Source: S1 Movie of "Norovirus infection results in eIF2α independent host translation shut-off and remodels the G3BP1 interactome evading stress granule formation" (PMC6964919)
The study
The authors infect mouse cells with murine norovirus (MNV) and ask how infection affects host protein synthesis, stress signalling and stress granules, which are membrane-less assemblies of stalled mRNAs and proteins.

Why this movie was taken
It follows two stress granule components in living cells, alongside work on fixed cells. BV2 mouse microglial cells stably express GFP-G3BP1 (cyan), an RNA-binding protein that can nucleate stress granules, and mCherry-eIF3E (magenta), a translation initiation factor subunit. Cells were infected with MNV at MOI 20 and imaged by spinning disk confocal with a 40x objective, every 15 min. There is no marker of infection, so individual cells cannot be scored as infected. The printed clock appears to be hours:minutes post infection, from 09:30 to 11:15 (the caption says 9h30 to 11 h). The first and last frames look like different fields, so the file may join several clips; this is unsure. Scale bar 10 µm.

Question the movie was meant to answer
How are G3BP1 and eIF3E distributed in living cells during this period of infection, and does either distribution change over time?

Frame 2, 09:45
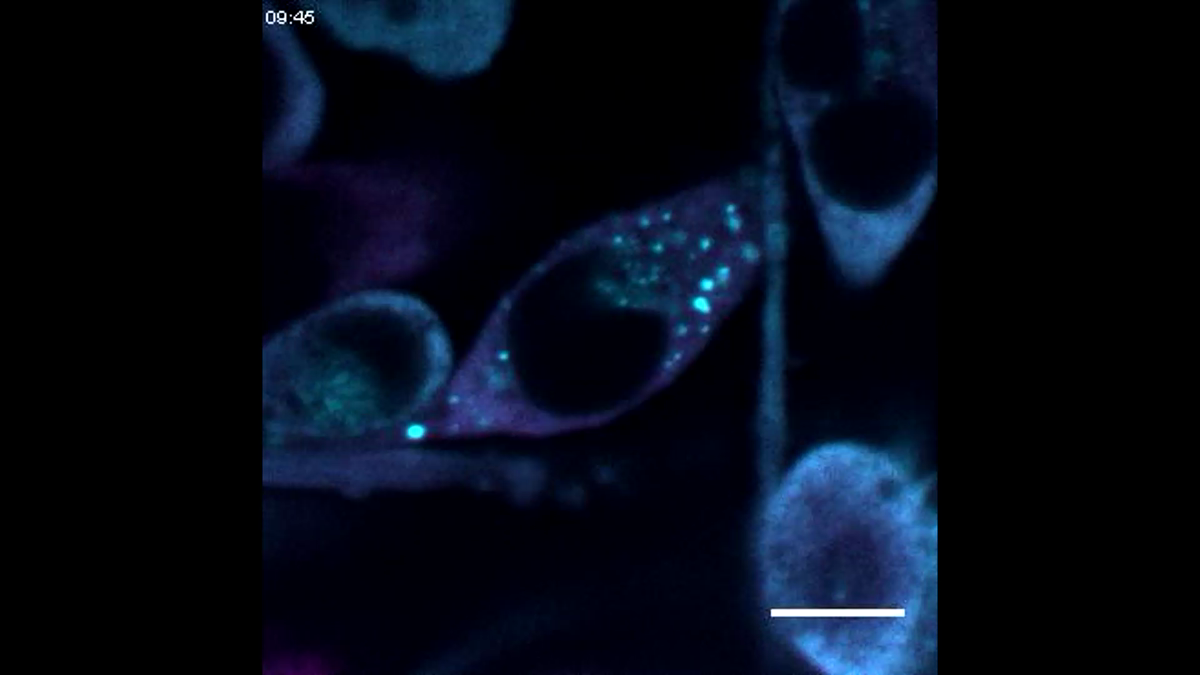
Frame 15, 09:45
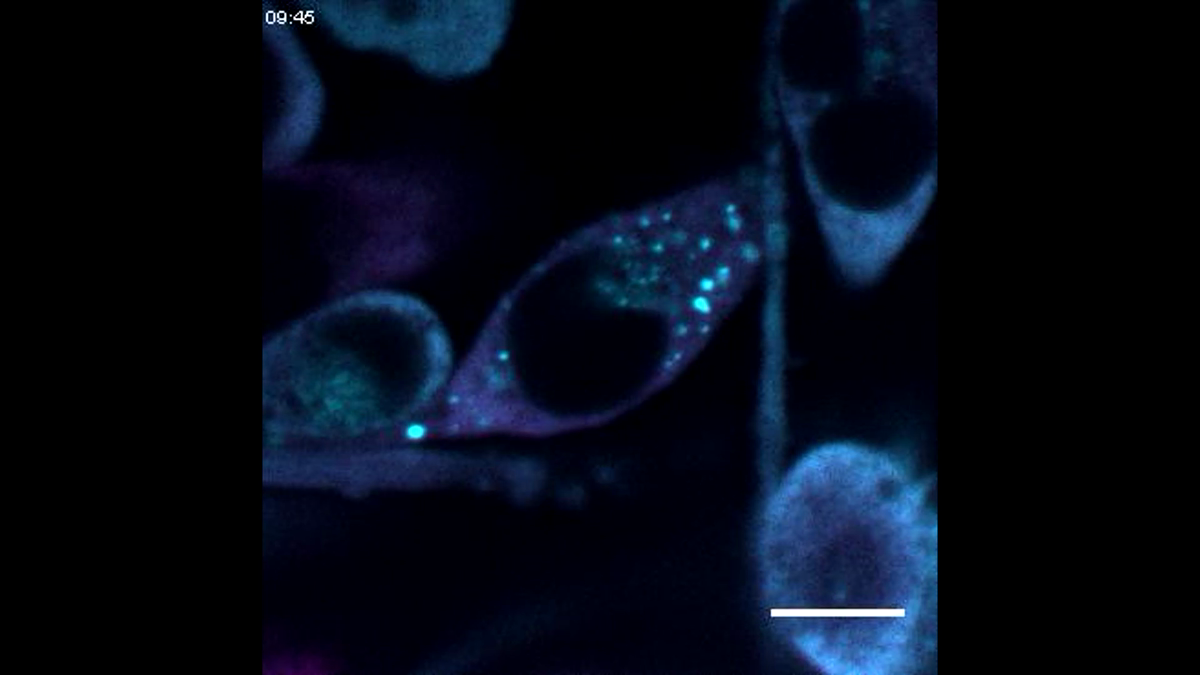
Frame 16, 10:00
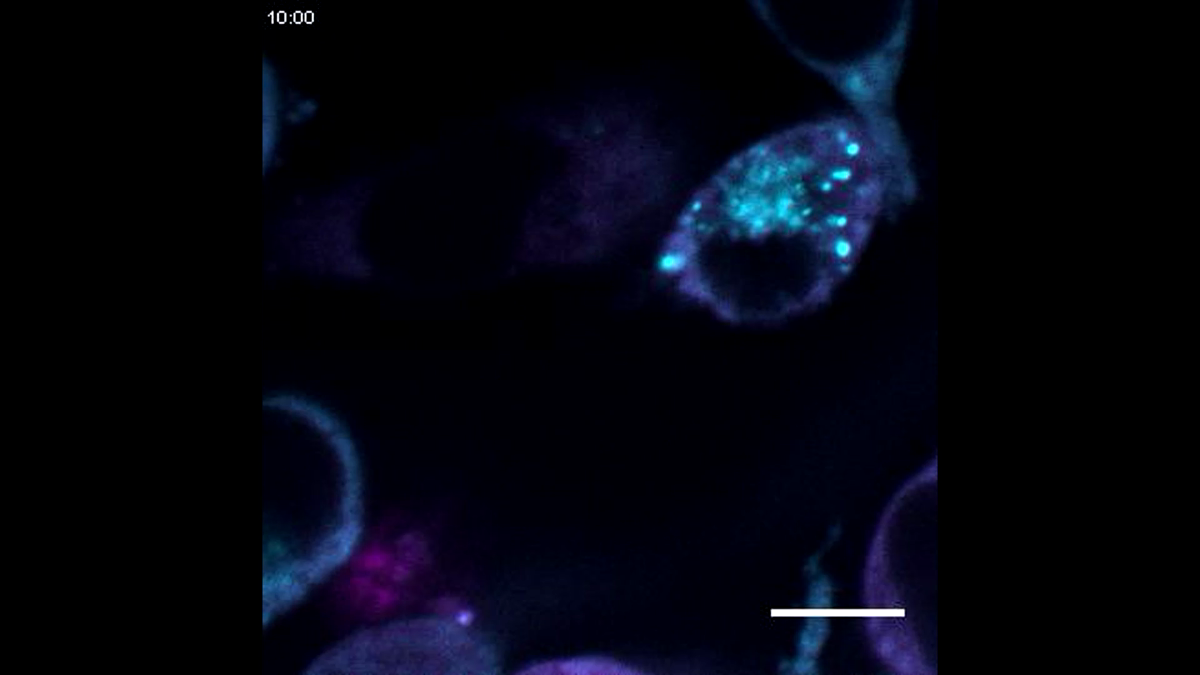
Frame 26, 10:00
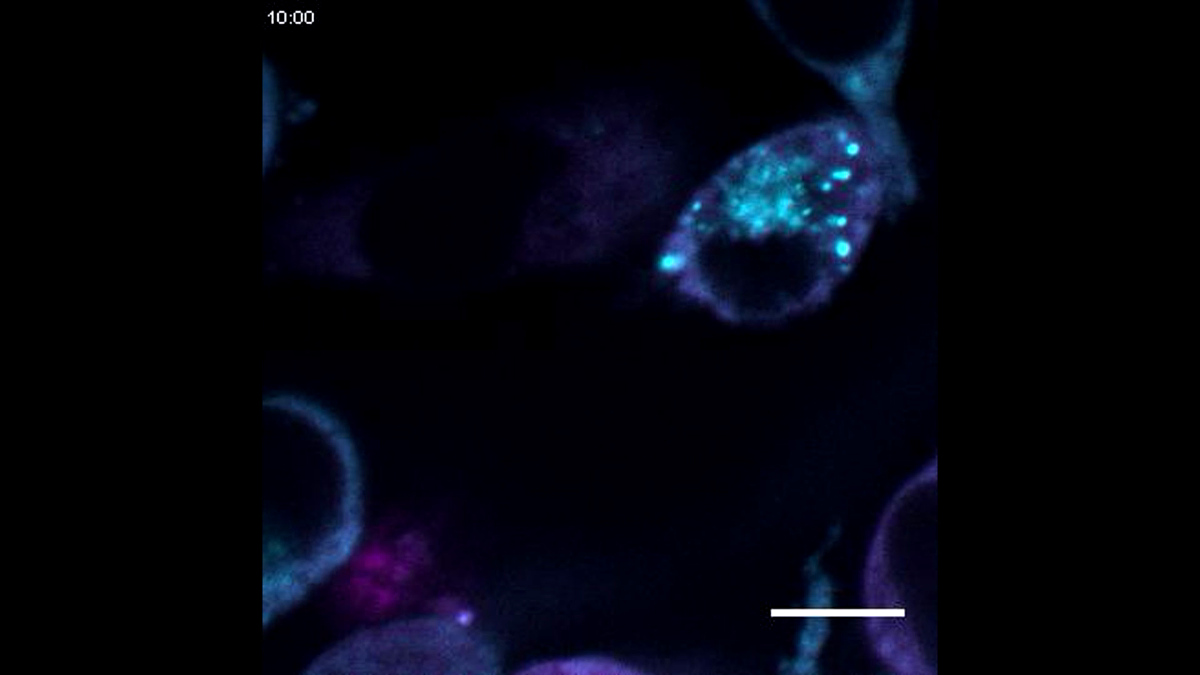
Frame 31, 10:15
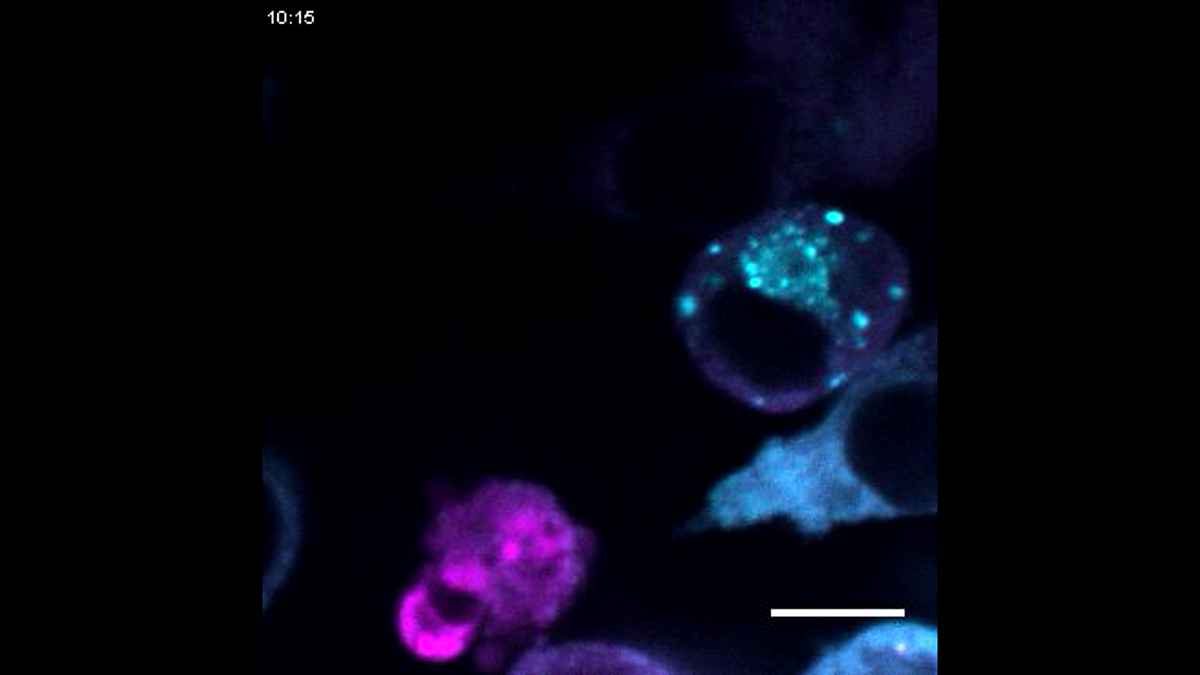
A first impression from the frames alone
G3BP1 gathers in a persistent perinuclear mass and in compact foci without visible eIF3E enrichment. Frames: G3BP1 is dim in the cytoplasm but intense in a mesh or mass of about 6 to 7 µm and in round foci. eIF3E stays diffuse and is weaker in the mass at 10:00. Established: conventional stress granules normally recruit eIF3. Inference: G3BP1 is captured by another scaffold, possibly viral replication membranes. The core behaviour is anticipated by earlier MNV work, but its persistence for at least 45 minutes in one living cell is informative.

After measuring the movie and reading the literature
G3BP1 clumps beside nucleus without eIF3E
In one mouse cell from a norovirus-infected culture, the stress-granule protein G3BP1 sits in a bright patch beside the nucleus at four successive time points spanning 45 minutes, with the translation factor eIF3E lower there, which is what the source paper already reports and shows with this movie.

Murine norovirus copies its RNA beside the nucleus, and G3BP1, a protein that can build stress granules, is known to be drawn there. The first reader saw, in one cell, a lasting G3BP1 mass next to the nucleus and compact spots elsewhere, with eIF3E diffuse.

First, what could not be tested. The cell carries no infection marker, there is no live mock or arsenite movie, and raw channels are missing. One test came out against the reading: in the compressed movie, red at 23 of 33 spots lies above every value simulated without eIF3E enrichment. The observation is therefore only partly confirmed from the movie.

The mass itself is real. The file holds eight images, and one followed cell shows the mass at four of four time points from 10:00 to 10:45. It measures 5.8 to 7.0 µm and is 2.8 to 3.7 times brighter in G3BP1 than the cytoplasm, with eIF3E at 0.64 to 0.76. Thickness or focus would raise both. At 09:45 it is only a faint mesh (1.24), so persistence counts from 10:00. Two fainter patches, perhaps in a single neighbouring cell, show the same direction: G3BP1 1.55 and 1.63, eIF3E 0.66 and 0.61.

For the spots, the authors' separate mCherry panel helps. It shows this cell at 10:15 with smooth eIF3E and no spots, although 7 of 10 spots read high in the movie at that time. The movie's red therefore over-reads at bright spots. That settles 10:15; the other time points rest on analogy.

The cause was not tested here. The paper supplies it from fixed cells: juxtanuclear G3BP1 coincides with NS3 and double-stranded RNA, eIF3B is absent, and the foci resist cycloheximide and ISRIB. Endogenous G3BP1 does likewise. Infected cells can still form eIF3B-positive granules when treated with hippuristanol, but almost none do untreated. Bystander granules without eIF3, known from feline calicivirus, remain possible for the peripheral spots. Cell death is unlikely as the cause, since spots and mass precede the blebbing seen at 11:00.

The result is already in the source paper. The movie's legend states G3BP1 aggregation in living cells, S5C is this cell, and the text says that eIF3E is excluded. An independent group found G3BP1 at norovirus replication sites without eIF3 stress granules, and an arterivirus behaves alike. What is added is a set of numbers for one cell. The finding is ordinary and explained.

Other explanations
1. Canonical stress granules: about 5% for the whole pattern, about 12% for the peripheral foci. For: 23 of 33 foci read above the no-enrichment range in red; infected cells can still make eIF3B-positive granules when treated with hippuristanol (Fig 6C,D). Against: mCherry panel at 10:15 without foci; untreated infected cells show almost none (Fig 6D; S4B); fixed foci resist CHX and ISRIB.
2. Paracrine granules of an uninfected bystander, which lack eIF3 subunits in feline calicivirus infection (PMC8976915): about 5% for the whole pattern, about 15% for the foci. For: no infection marker. Against: the juxtanuclear mass matches NS3- or dsRNA-positive cells.
3. Aggregation caused by cell death: about 5%. For: blebbing by 11:00, and a second blebbing cell with foci at 10:45 (a check picture). Against: foci at 09:45 in a spread cell, mass at 10:00-10:45 before overt blebbing.
4. Focus or thickness: under 3% for the mass, since red falls where green rises; it may explain the 09:45-to-10:00 change.
5. eIF3E deficit in the mass only from compression or display: about 15%. Simulation does not make it, but the real file departs from the simulation at foci.
6. Overexpression artefact: about 3%; endogenous G3BP1 does the same.

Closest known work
Nearest: PMC6964919 (source; opened, passages and figures): same cell line, same movie, same conclusion. Left as new: only the numbers for one cell (mass 2.8-3.7 times cytoplasm at 4 time points over 45 min), not a new biological result. PMC6581855 (mBio 2019; opened, passages): fixed MNV-infected macrophages, G3BP1 at replication sites marked by VPg or NS4, no eIF3-eta stress granules; fixed, other cells. PMC6739877 (eLife 2019; opened, passages): G3BP1 enriched with MNV replication proteins and VPg; proteomics, not live imaging. PMC12282152 (SHFV 2025; opened, passages): G3BP1 near viral dsRNA while eIF3A and eIF4G stay diffuse; other virus, fixed. PMC8976915 (opened, passages): eIF3-free G3BP1 granules in bystander cells of feline calicivirus infection; rival for the foci. PMC6356845 (opened, passages): MNV clusters near the microtubule organising centre; fits the position, not about G3BP1.

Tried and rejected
Automatic segmentation at 09:45 and 11:15 picked merged foci; at 10:15 its cell mask leaked into a neighbour, so hand-placed regions were used for ratios. Frames 2-75 as many samples: rejected, 5 images. Using the movie's red alone to prove that foci lack eIF3E: rejected, since 23 of 33 foci read high. Reading that excess as real eIF3E: not accepted at 10:15 because the mCherry panel shows none; unresolved at the other times. A scale conflict between the 5 µm bar of S5C and the 10 µm bar of the movie: none by eye. Live mock or arsenite control: none exists.

